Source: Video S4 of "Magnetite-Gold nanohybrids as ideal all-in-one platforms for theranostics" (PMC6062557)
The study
The authors make two-part Fe3O4-Au nanoparticles, coat them with a polymer, attach dyes or a drug, and test them in cultured 4T1 mouse breast cancer cells and in mice with 4T1 tumours, using intravital microscopy and MRI among other methods.

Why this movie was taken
It follows the particle and its load separately in a living, anaesthetised mouse. Particles were injected intravenously, and superficial vessels of a subcutaneous 4T1 tumour were filmed by confocal intravital microscopy. Red is Cy5, bound covalently to the gold part and marking the particle. Green is Nile Red, held non-covalently in the polymer shell as a stand-in for a hydrophobic drug. Overlap of red and green looks yellow. Blue is Ly6G antibody, marking neutrophils. Single panel, opening with a text card. Stated rate 0.1 frame/s over 440 s; a clock is printed (0:05:49 in the last usable frame). Scale bar 50 µm.

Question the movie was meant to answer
Where are the particle label and the loaded dye in and around the tumour vessels, and does either distribution change over time?

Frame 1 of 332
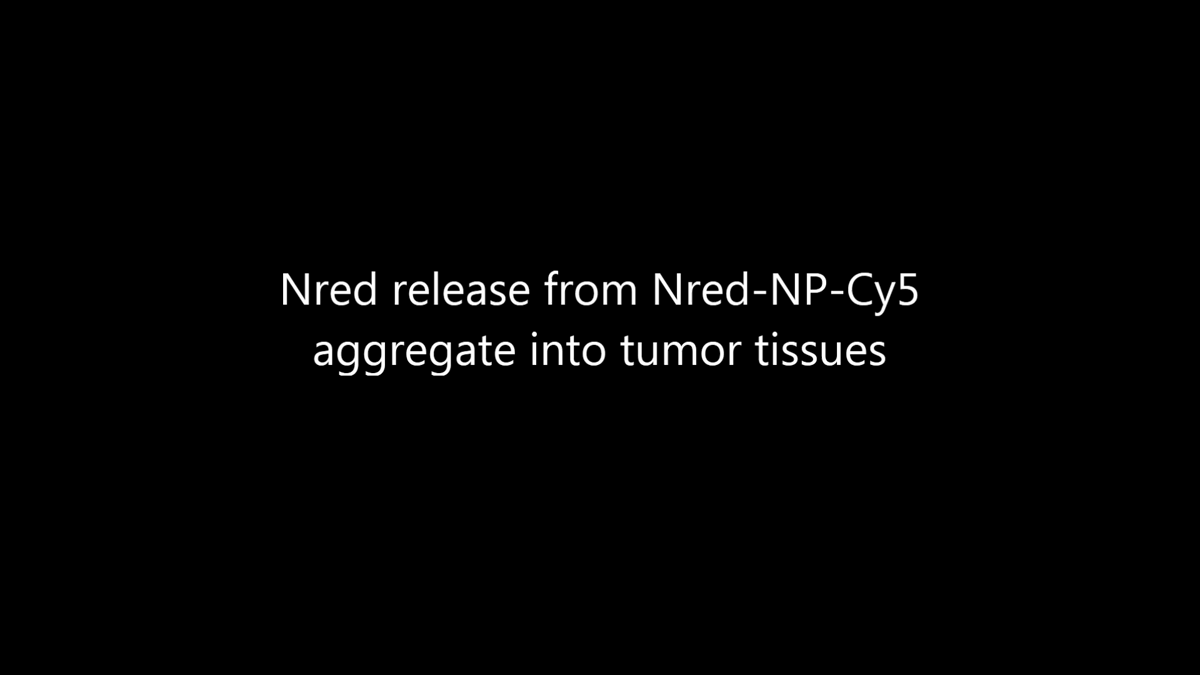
The system is the blood supply of a subcutaneous 4T1 mammary tumour in a living mouse, with injected hybrid particles passing through it. Vessels in such tumours are typically tortuous, slowly and unevenly perfused, and leaky in patches. Particles tens of nanometres across tend to stay in the blood unless the wall opens, and they can clump with plasma proteins, stick to endothelium or be taken up by phagocytes. 4T1 tumours are also known to draw in many neutrophils, marked here by Ly6G, which crawl along vessel walls and can take up or carry particles.

The two dyes should behave differently. Cy5 is covalently bound to the gold and reports the particle. Nile Red is only dissolved in the polymer shell, so it can partition into nearby membranes, lipoproteins or lipid droplets; because it fluoresces strongly in such surroundings, a brighter signal need not mean more dye. Nile Red spreading beyond a stationary Cy5 deposit would suggest unloading, whereas both moving together would suggest particle transport.

No tissue is visible yet, so the state of the vessels, particles and neutrophils is unknown. The opening card names release from an aggregate into tumour tissue, which is the authors' reading and still to be tested against the images.

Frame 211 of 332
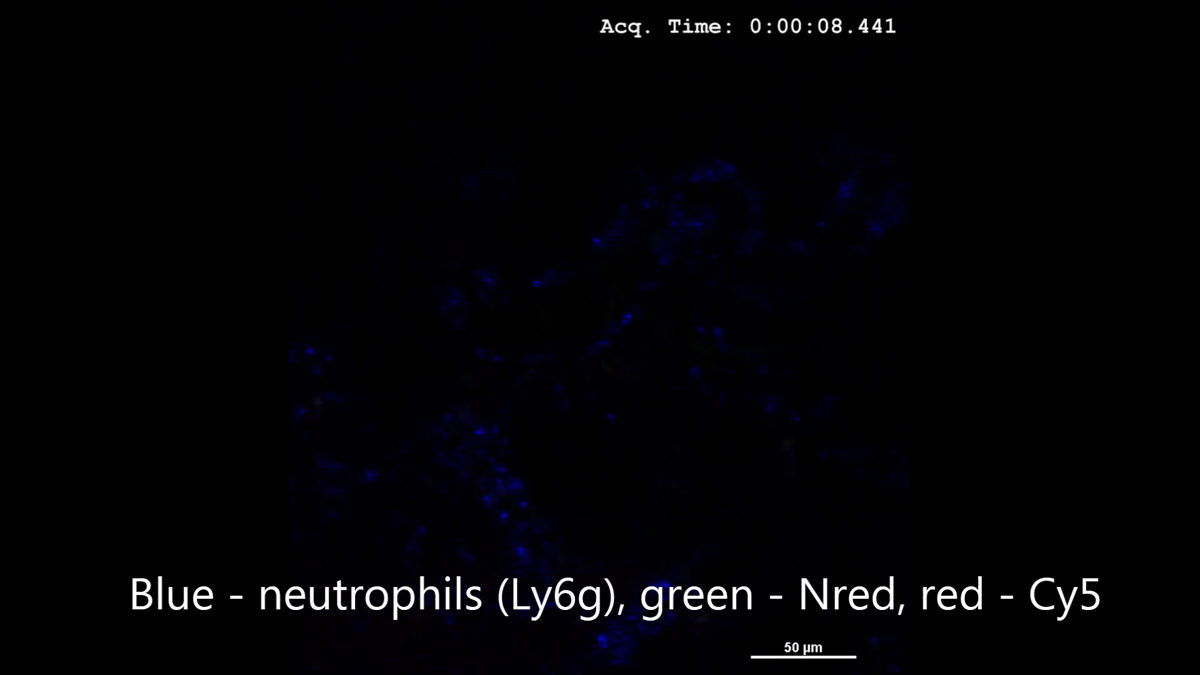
The tumour is at its baseline: Ly6G is the only clear signal 8 s into the recording, while Nile Red and Cy5 are barely above background. Either few particles have reached these vessels yet, or they are too dilute in the blood to register. The few faint traces that do show appear with all three labels at once, so they are more likely tissue autofluorescence than particles.

The Ly6G signal lies in patches and short rows bordering darker areas, probably neutrophils lodged along vessel walls or in the tissue beside them. Many spots are only about 3–5 µm across, smaller than a whole neutrophil of roughly 10 µm, so they may be cells cut by the optical section, patchy surface staining or antibody-bearing debris. Without a vessel marker, the dark areas cannot be assigned to lumen or tumour tissue. No aggregate, and so no release, is evident yet.

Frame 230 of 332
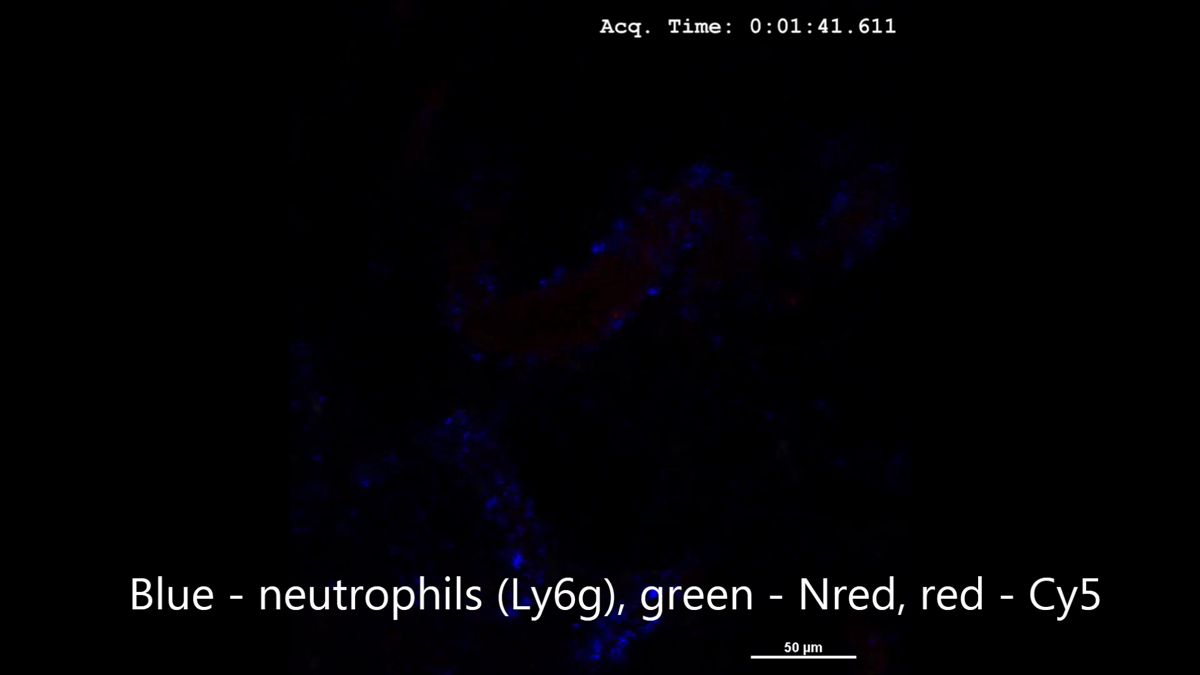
Particles have now reached the tumour circulation: Cy5 fills a curved vessel about 35 µm wide, absent at 1:11 and present at 1:42. A front this abrupt fits a bolus injected during or just before recording, and the low Cy5 at the start therefore probably meant that particles had not yet arrived. The diffuse filling suggests mostly dispersed particles in plasma, with no obvious leak across the wall.

The Cy5 also resolves the anatomy. The dark band between the upper Ly6G rows was lumen, and those rows line its wall. They hold roughly the same course throughout, as expected for adherent neutrophils rather than cells carried by flow. Fainter Cy5 in other segments may reflect uneven perfusion or vessels lying partly out of focus.

Nile Red does not visibly fill the lumen alongside Cy5. It may be too dim in circulating particles, or have partly left them already. One tiny spot at the lower wall, next to Ly6G, is brighter than the surrounding lumen in Cy5 but carries next to no Nile Red; it could be a small cluster, but it needs to persist.

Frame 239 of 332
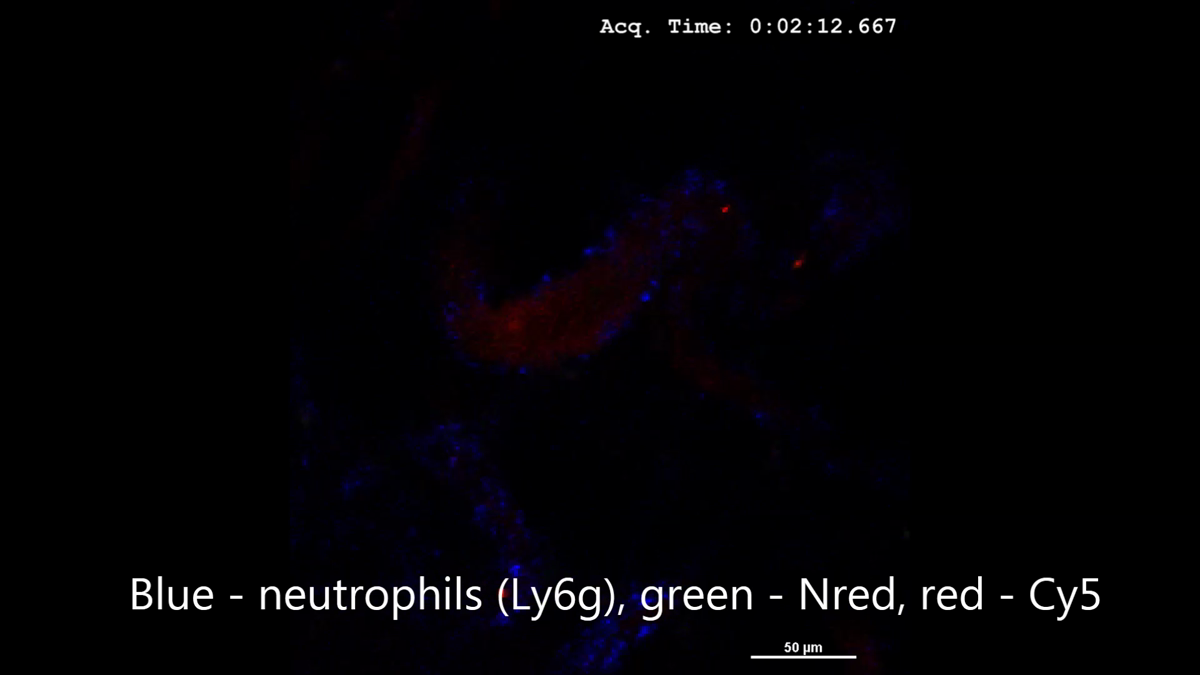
Particles are still building up in the tumour blood. In the main vessel's middle stretch, Cy5 nearly doubles by 1:57 and rises more than twofold again by 2:12, and a branch running down beside it and a thin vessel further off become easier to see. A rise lasting at least 30 s fits a slow injection, delayed tumour perfusion or a bolus still mixing into the blood better than the single abrupt front I suggested earlier. The Ly6G outline of the vessel stays in place and equally bright, so a focus shift is unlikely to explain it. Cy5 still stops at the vessel edge, so there is no visible leak.

Bright, compact Cy5 spots now appear too, probably particle clusters. One near the thin vessel at 1:57 is gone by 2:12, when others appear near the main vessel's bend and beside the neighbouring Ly6G patch. Clusters carried by flow or briefly caught would behave this way. The earlier tiny spot at the lower wall has also gone, so it was not a lasting deposit.

The wall-lining Ly6G rows largely hold their places. Nile Red still does not fill the lumen, and the new spots carry hardly any of it, so unloading cannot be judged.

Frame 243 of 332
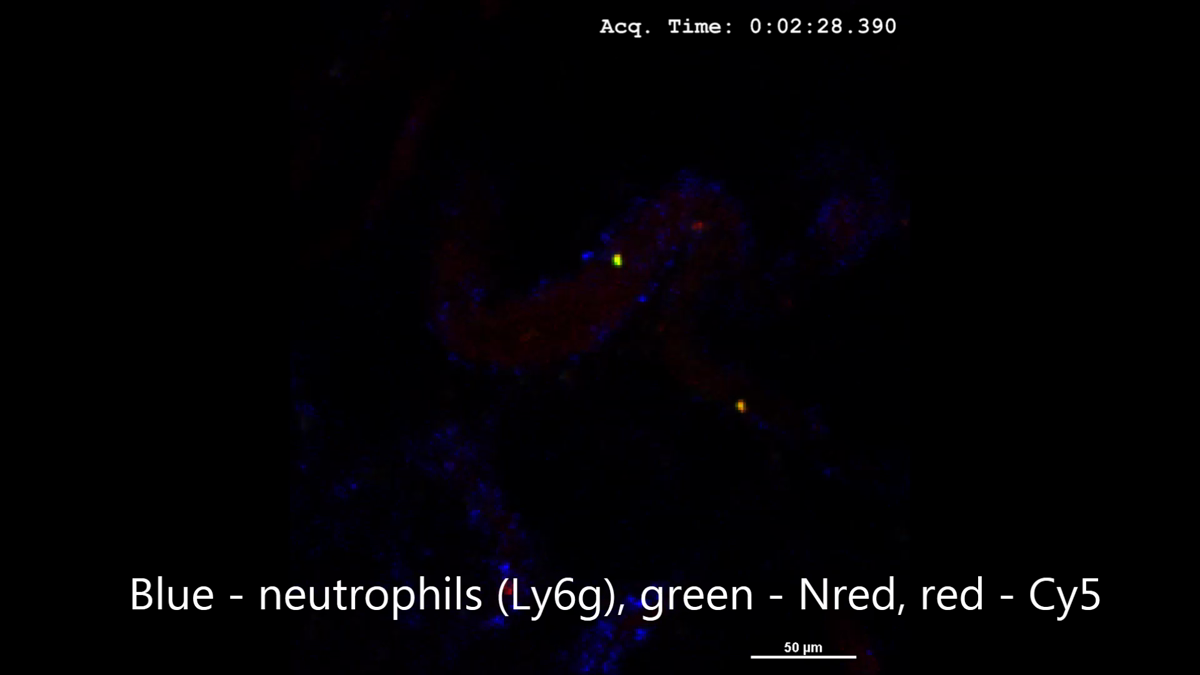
Particle clusters carrying both labels have now appeared in the tumour vessels, the first clear sign that Nile Red is still travelling with the particles. At 2:28 one lies just inside the upper wall of the main vessel, close to a Ly6G spot, and another lies in the branch. Each is about 4–6 µm across, far larger than a single particle, so aggregates are likely, though particle-laden cells or debris could look similar. Neither was there at 2:12, so whether they are lodged or passing is unknown. The upper one is richer in Nile Red, perhaps from a different load or dye environment; its slight Nile Red edge is too small to indicate release.

The earlier spots by the bend and the neighbouring Ly6G patch have gone from their places, as expected of mobile clusters. Diffuse Cy5 has evened out along the main vessel: it falls by half or more in the lowest stretch, where it was brightest, while rising at the bend. Mixing of the bolus explains such opposite changes better than a focus shift. Cy5 remains within the vessels, and the wall-lining Ly6G changes little.

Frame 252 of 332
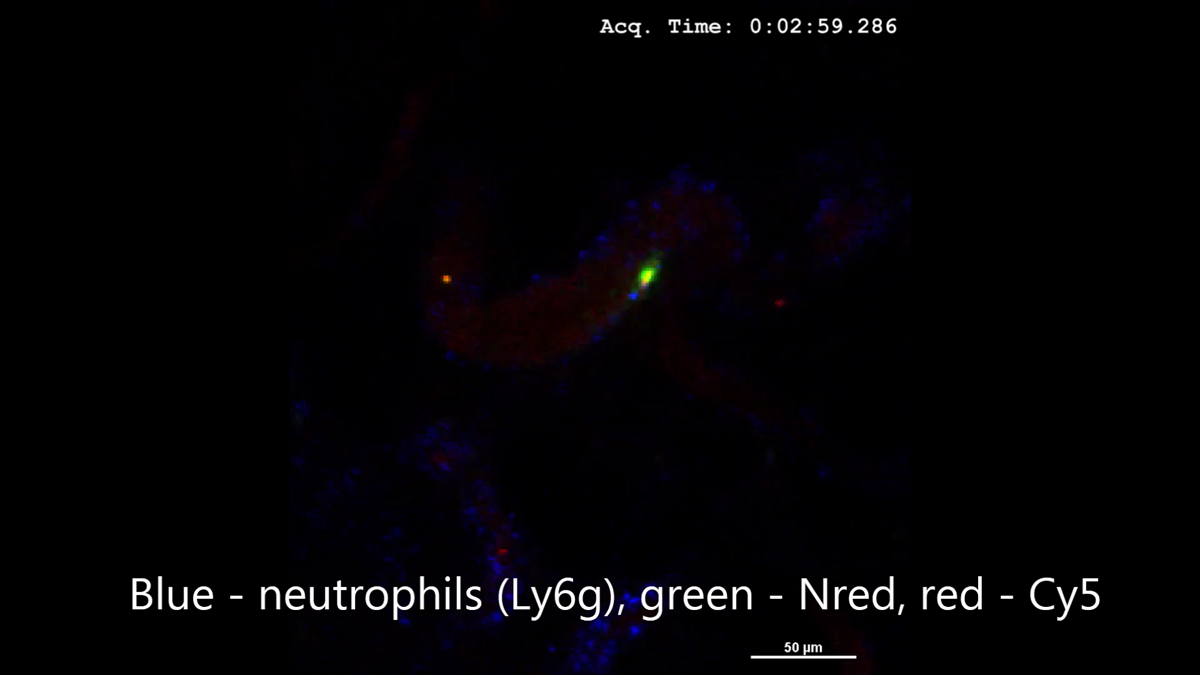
A particle aggregate has probably caught on the lower wall of the main vessel, and Nile Red now reaches beyond its Cy5, the first pattern here that could mean unloading. The two-label cluster by the upper wall has left its place. Two spots lay in mid-lumen at 2:43, and by 2:59 a larger deposit sits beside a Ly6G spot that was already on the lower wall. Clusters may have drifted across and merged there, but 15 s gaps cannot link them.

Nile Red forms a bright patch about 16 µm long around a compact two-dye core, with a fainter tail reaching about 40 µm along the wall toward the far limb of the vessel and less than 20 µm the other way. This would fit dye moving into endothelial or neutrophil membranes, or into plasma, while the particle stays put. In cultured cells, Nile Red in polymer particles does pass to cells mainly on contact, and partly through the medium [PMC4355425]. Blur from a very bright spot, or motion during the scan, could mimic it, so persistence is the test. Whether the dye has crossed into tumour tissue cannot be told.

The branch cluster has gone and another has appeared in the far limb of the main vessel, so clusters remain mobile. Diffuse Cy5 still stays within the vessels.

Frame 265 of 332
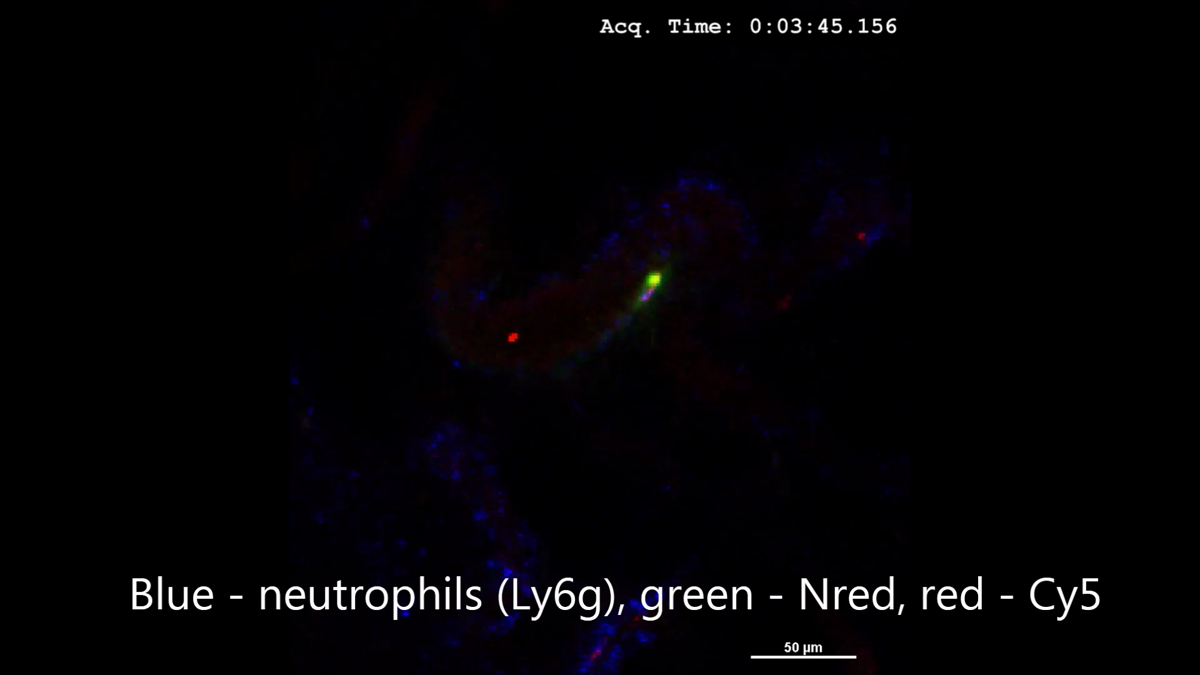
The deposit on the lower wall is probably unloading: it has stayed lodged for 46 s, while Nile Red has spread well beyond the Cy5. By 3:15 the Nile Red trail already follows the wall for about 65–70 µm toward the far limb but less than 20 µm the other way, and it holds that length to 3:45 as the two-label core stays compact. Such one-sidedness makes the blur or scan motion I raised less likely. Membrane diffusion alone is probably too slow for this distance within 15–30 s, so plasma may be carrying dye along the wall, with endothelium taking it up. Faint Nile Red also rises inside the far limb but hardly at the bend, which fits carriage in one direction. Just outside the lower wall a very faint Nile Red haze has begun to rise within about 15 µm, possibly early entry into tissue.

The adjacent Ly6G spot now overlaps Cy5, so a neutrophil may be holding or taking up particles, or simply lying against the deposit.

Other clusters still come and go, some with both labels; a bright one in the lumen at 3:45 shows almost only Cy5, so loading varies or some have already lost dye. Diffuse Cy5 has faded somewhat, perhaps through clearance or focus drift, with no clear leak.

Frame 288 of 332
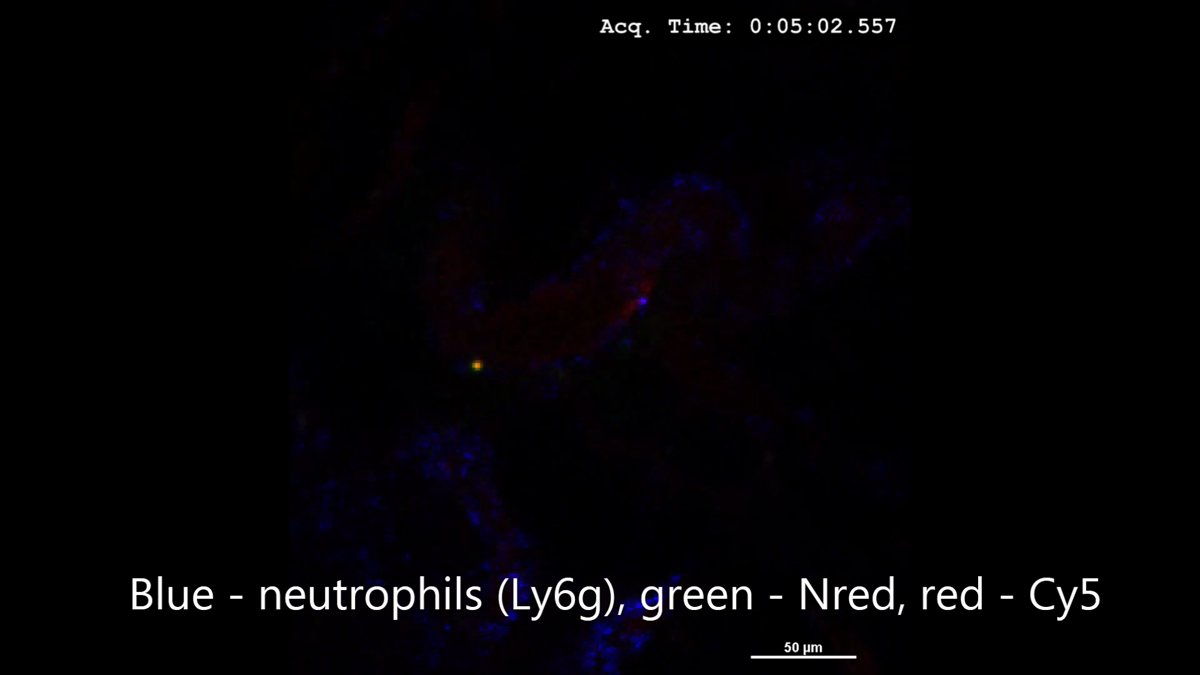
The lodged aggregate has lost its Nile Red faster than its Cy5 and come apart, which strengthens the case for unloading. The core shifts toward Cy5 and dims through 4:16, then gives way to several small, mainly Cy5 spots along the wall at 4:31. By 4:47 Nile Red has all but gone from the core, and only faint Cy5 remains around the persistent Ly6G spot. The fragments lie in the same direction as the Nile Red trail, so flow probably sheared particles off and carried dye that way.

As the trail fades, a very faint Nile Red haze builds outside the vessel, beyond the lower wall and the far limb. By 4:47 it is detectable 15–30 µm from the wall, where Cy5 rises much less in proportion, and almost none appears around the bend on the other side. Some dye has therefore probably entered the perivascular tissue, while much has been washed away or diluted. The signal is close to the detection limit, and nothing shows which cells hold it.

A second two-label cluster appears at the lower wall at 4:00, shifts about 12 µm in 15 s, then creeps only about 6 µm by 5:02, as if rolling and catching, or perhaps carried by a cell. It keeps its Nile Red without a clear fringe, so unloading differs between aggregates, and bleaching alone is unlikely to explain the first one's loss. Diffuse Cy5 remains mostly inside the vessel.

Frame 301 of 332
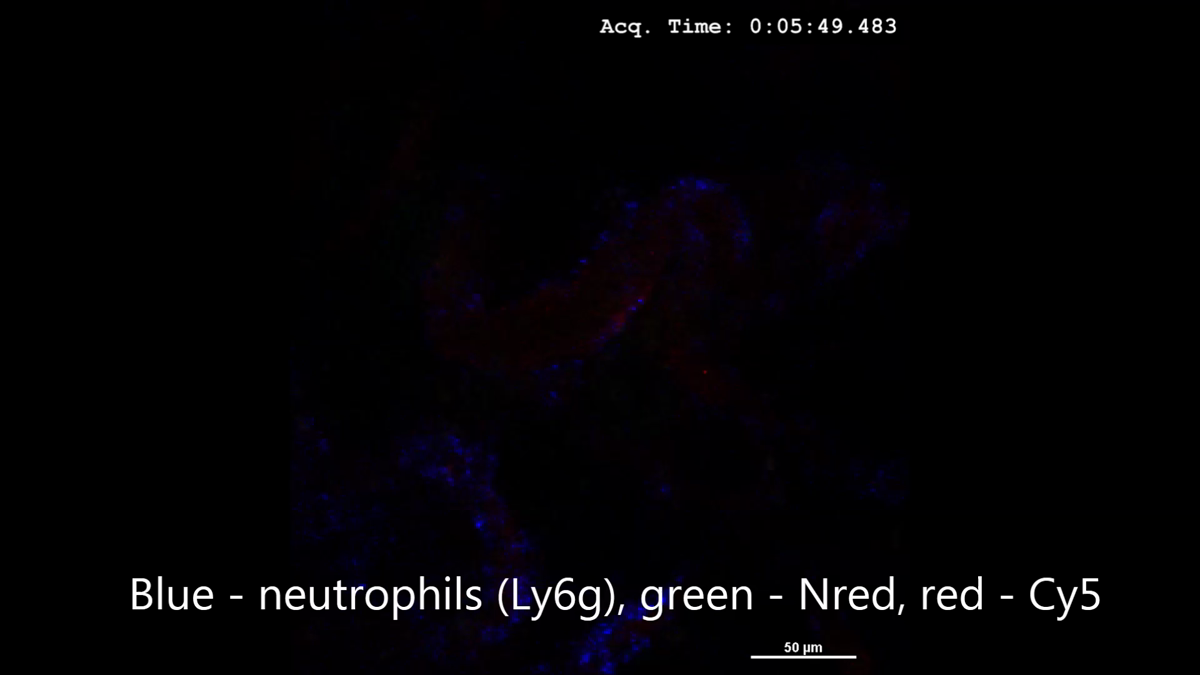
The tumour vessels have cleared nearly all their particle clusters, and a second probable unloading event has come and gone. At 5:18 the thin vessel holds a small Cy5 core with Nile Red stretching roughly 25–35 µm along its course, and by 5:33 both are gone. Dye leaving an aggregate into confined plasma or the nearby wall would look like this; scan motion should smear Cy5 too if both dyes were imaged together. The rapid loss fits washout in this vessel.

The main vessel behaves differently. Its bright trail has gone, but the very faint Nile Red haze beyond the lower wall and far limb persists and still strengthens 15–30 µm out, while Cy5 at that distance barely changes. This fits a small amount of dye spreading through perivascular tissue without the particles.

The second two-label cluster left the lower wall by 5:18 with no Nile Red residue, so it probably detached largely intact. Later clusters are mainly Cy5-only and transient, including one in the main lumen at 5:33.

By 5:49 diffuse Cy5 still fills the main vessel. Some also lingers on the lower wall beside Ly6G spots, its brightest part having moved about 6 µm along the wall since 5:18; a crawling neutrophil could be carrying it, or loose particles could be creeping with the flow. Unloading is therefore local and brief, leaving only a trace of Nile Red outside the vessel.

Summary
The tumour's blood vessels carry the particles as a dispersed pool plus occasional micrometre-scale clusters, past walls lined by Ly6G-positive spots. Nile Red is held only loosely in the polymer shell, so it can leave for plasma lipoproteins or membranes while Cy5 stays with the gold. Cy5 was barely detectable at 0:08, filled the main vessel by 1:42, peaked there at 2:12 and stayed, dimmer and without obvious leakage, to the last image at 7:22. Clusters carrying both dyes appeared by 2:28, and most were gone from their places within one or two frames. One deposit was lodged on the lower wall beside a Ly6G spot at 2:59. By 3:15 its Nile Red trailed 65–70 µm along the wall in one direction from a compact core. The core then turned mainly Cy5, fragmented at 4:31, and left a faint Cy5 remnant by 4:47. As the trail faded, a very faint Nile Red haze spread outside the vessel on the trail side and persisted to 7:22. A brief, similar separation appeared in the thin vessel at 5:18. Flow probably carried much of the dye away.

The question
The movie answers partly. Cy5 lies in vessel lumens, both diffusely and in clusters. Nile Red is seen mainly in some clusters and the trail, with only a faint, temporary rise in the lumen of the far limb. Both distributions change: Cy5 arrives between 1:11 and 1:42, and Nile Red spreads beyond Cy5 from 2:59, most strongly at 3:15–3:45, with the bright trail gone by about 5:02; 5:18 shows a second, briefer example. This supports local unloading from a lodged aggregate. Bleaching alone is unlikely, because a second cluster kept its Nile Red over four to five scans, although saturation and environment-dependent brightness limit any measure of dose. A small release into tissue is probable: haze 15–30 µm beyond the lower wall and far limb kept strengthening after the trail had faded, while Cy5 there barely changed and the tissue around the bend showed almost none. It lies near the detection limit, and neither wall nor tumour cells are labelled, so delivery to tumour cells is not established.

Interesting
First, the deposit sat against a Ly6G spot that was there before it. Afterwards a Cy5 patch beside Ly6G moved along the lower wall, about 21 µm between 5:02 and 6:36, or roughly 14 µm per minute. That is near the 10 µm per minute of neutrophils crawling inside inflamed mouse muscle venules [PMC4007766], so a neutrophil may have taken up particles and carried them; loose particles creeping with flow could look the same. Confidence is low, from one event; neutrophil depletion, or faster three-dimensional imaging with a membrane marker, would test it.

Second, the Nile Red trail ran mostly one way along the wall, the fragments followed it, and the later haze lay on that side. Near-wall plasma flow may therefore set which tissue receives released drug. Confidence is moderate for directional spread and low for the mechanism; tracking flow with labelled red cells and comparing a covalently bound dye would help.

Third, many Ly6G spots lining the vessels measure only 3–5 µm and hold roughly the same course for minutes, whereas in another tumour filmed in this study Ly6G mostly marks rounded cells about 8–10 µm across. The small spots could be adherent neutrophils cut by the optical section, neutrophil fragments, or antibody bound to or taken up by endothelium. Confidence in any one is low; an isotype control, a neutrophil reporter mouse and CD31 staining would separate them.

